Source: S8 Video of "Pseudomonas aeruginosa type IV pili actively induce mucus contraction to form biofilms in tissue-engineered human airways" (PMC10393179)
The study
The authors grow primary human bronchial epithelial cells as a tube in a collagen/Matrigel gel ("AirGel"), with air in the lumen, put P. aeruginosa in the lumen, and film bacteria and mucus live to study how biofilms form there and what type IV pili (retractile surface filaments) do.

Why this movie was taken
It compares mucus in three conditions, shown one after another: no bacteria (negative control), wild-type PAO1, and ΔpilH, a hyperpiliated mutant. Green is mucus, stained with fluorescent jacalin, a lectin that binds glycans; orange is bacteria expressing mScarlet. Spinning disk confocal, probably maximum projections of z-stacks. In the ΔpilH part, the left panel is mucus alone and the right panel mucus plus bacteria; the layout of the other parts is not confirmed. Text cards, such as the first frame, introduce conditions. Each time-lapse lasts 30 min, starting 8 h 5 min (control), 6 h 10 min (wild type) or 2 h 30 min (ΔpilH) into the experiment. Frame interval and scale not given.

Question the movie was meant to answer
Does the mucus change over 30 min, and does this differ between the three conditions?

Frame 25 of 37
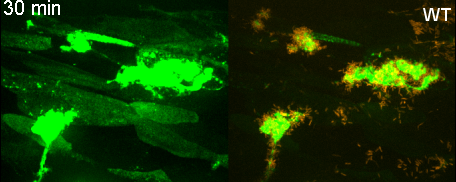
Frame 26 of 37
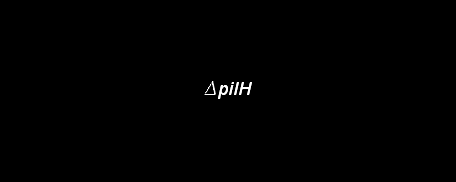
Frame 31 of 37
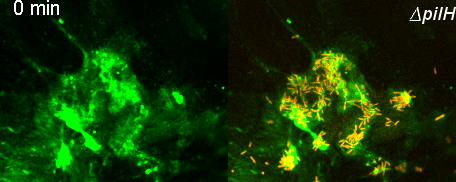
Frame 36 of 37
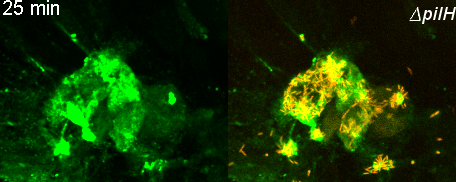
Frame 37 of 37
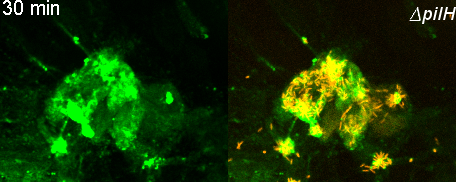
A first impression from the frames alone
A neighbouring body takes on a domed outline and shows diffuse mScarlet-channel signal as mucus contracts. Seen: the faint surface around the satellite clump has a vague outline at 0 min and a rounded, clearer margin by about 15-30 min. It and the central gap show a diffuse haze in the bacterial channel without resolved rods. Inference: epithelial cells may be rounding, swelling or being lifted into a mound by traction through the attached mucus, or a mucus film may be gathering over them. The haze could be autofluorescence of stressed cells, out-of-focus or internalised bacteria, or bleed-through. This is a possible host-cell response, distinct from mucus compaction, and bodies existing before this clip could still change shape.

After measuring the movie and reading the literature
Domed, glowing bodies were there before the clip
The faint rounded bodies beside the contracting mucus are real, but a longer movie of the same spot shows they were already rounded and glowing up to 55 minutes earlier, faded, and partly came back during this clip, probably because the imaged depth shifted, so the clip does not show cells rounding up.

The first reader proposed that host cells round up or are lifted as ΔpilH bacteria contract mucus. The description of the frames is fair, but the response it implies is not shown.

No z-stack, cell dye or bacteria-free red channel exists, so cell height, identity and death cannot be tested here. What is seen: a two-lobed body under the satellite clump and another in the central gap have unresolved red signal above a flat background, and it rises in the clip (25 to 34, then 32; 32 to 47, then 42). The right margin in green becomes clearer.

The S9 movie shows the same field for longer. Three clip frames match 150, 165 and 180 min. At 95-120 min the bodies are already rounded, bi-lobed and hazy. All three hazy bodies measured in this one field, including a lone one elsewhere, are dimmer at 140-150 min than at 120 min and then partly recover. So rounding and glow did not arise in the clip. The red right edge stays at 527-530 px during it.

Why they faded is inferred. Of 90 tiles, 18 lost over 40% of sharpness and 15 of those 18 recovered, which suggests a regional shift of the imaged depth. Several measurements do not fit neatly. The tile holding the body stayed sharp, green beside it stayed flat, and the body recovered 2.0-fold in the clip while the cleanly tracked lone body recovered only 1.13-fold. The right edge also drew in about 5 µm before the clip, and the satellite patch moved about 3 µm inward during it. Real dragging or lifting of one body is therefore not excluded. Mucus parting uncovers the central body, and neighbouring thin green material fades; both are parts of the contraction already published.

The haze is not jacalin bleed-through: a basal sheet of similar green has almost no red (1.5 against 18.4). Rod blur is an unlikely main source, since the bodies have their own outlines and one stands alone. Similar cell-shaped red haze appears in two of three independent movies; rounding in none. In S6 two of three such bodies could be tracked and they moved with the field, so I no longer call them static. Autofluorescent host cells or debris are my likeliest reading, untested.

The source paper reports mucus contraction, not these bodies, in the passages and Figs 3, 5 and 6 examined. The nearest paper opened shows biofilm growth bending epithelium. Transmission of pilus force through mucus to cells would be new, but this movie does not show it.

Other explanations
1. Real lifting, compaction or swelling by mucus traction (about 18%). For: larger recovery in the body than in the lone body; right edge inward about 5 µm between 95 and 150 min; satellite patch edge 42 -> 36.5 px (about 3 µm) in the clip. Against: rounded before the clip and red right edge unchanged during it. Height cannot be read from projections.
2. Mucus film gathering (part cause, about 35%). For: thin green features retreat and the right-hand green fades. Against: does not give red haze.
3. Blur from overlying rods as main source (about 10%). Against: own lobed edge, and a lone body away from clumps. For: some added light near rods cannot be excluded.
4. Jacalin bleed-through (about 5%). Against: red/green excess at 95 min is 18.4/37.7 in the body, 1.5/45.0 in a basal sheet. 
5. Internalised bacteria or diffused mScarlet (about 12%). Against: no resolved rods and present at 95 min; 95 min is still after inoculation, so not excluded.
6. Bleaching or display scaling: flat background of 14-15 and opposite trends by region argue against it.

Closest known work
Nearest opened: PMC7556879 (matched passages): V. cholerae biofilms bend and disrupt epithelial monolayers within about 20 h, and engulfed cells are dead. Same: bacterial communities deform host cells. Differs: growth-driven buckling, not pilus-driven mucus contraction. What would be new is force carried through mucus to cells, which is not shown here.
PMC5158079 (matched passages): P. aeruginosa aggregates on extruded apoptotic cells, including 16HBE14o- cells. Same: bacteria near rounded cells. Differs: death markers used, no mucus contraction.
PMC10393179 (source, opened): mucus contraction by pili; no host shape change found.
PMC4223071, PMC3320588 (search abstracts only): aggregates and pilus binding on epithelium.

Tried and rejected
Fixed lone-body box: contaminated by an aggregate; replaced by tight tracking, which weakened the shared recovery in the clip from 1.35 to 1.13-fold. Its starting point at 95 min was off centre, so 95 min is not used. Centroid of the lone body failed. Radial edge slopes and green-edge fits jumped between features. Lower-edge half-maximum failed at most times from 130 to 165 min. My earlier statement that S6 red bodies are static and unchanged is withdrawn: 2 of 3 move with the field, the third template failed, and areas fluctuate. Tile map includes text and scale-bar tiles. Scale-bar count of 69 px was a row-selection error; 0.55 µm/px comes from Methods (50 px = 27.5 µm) and fits a bar of about 89 px read from a check.

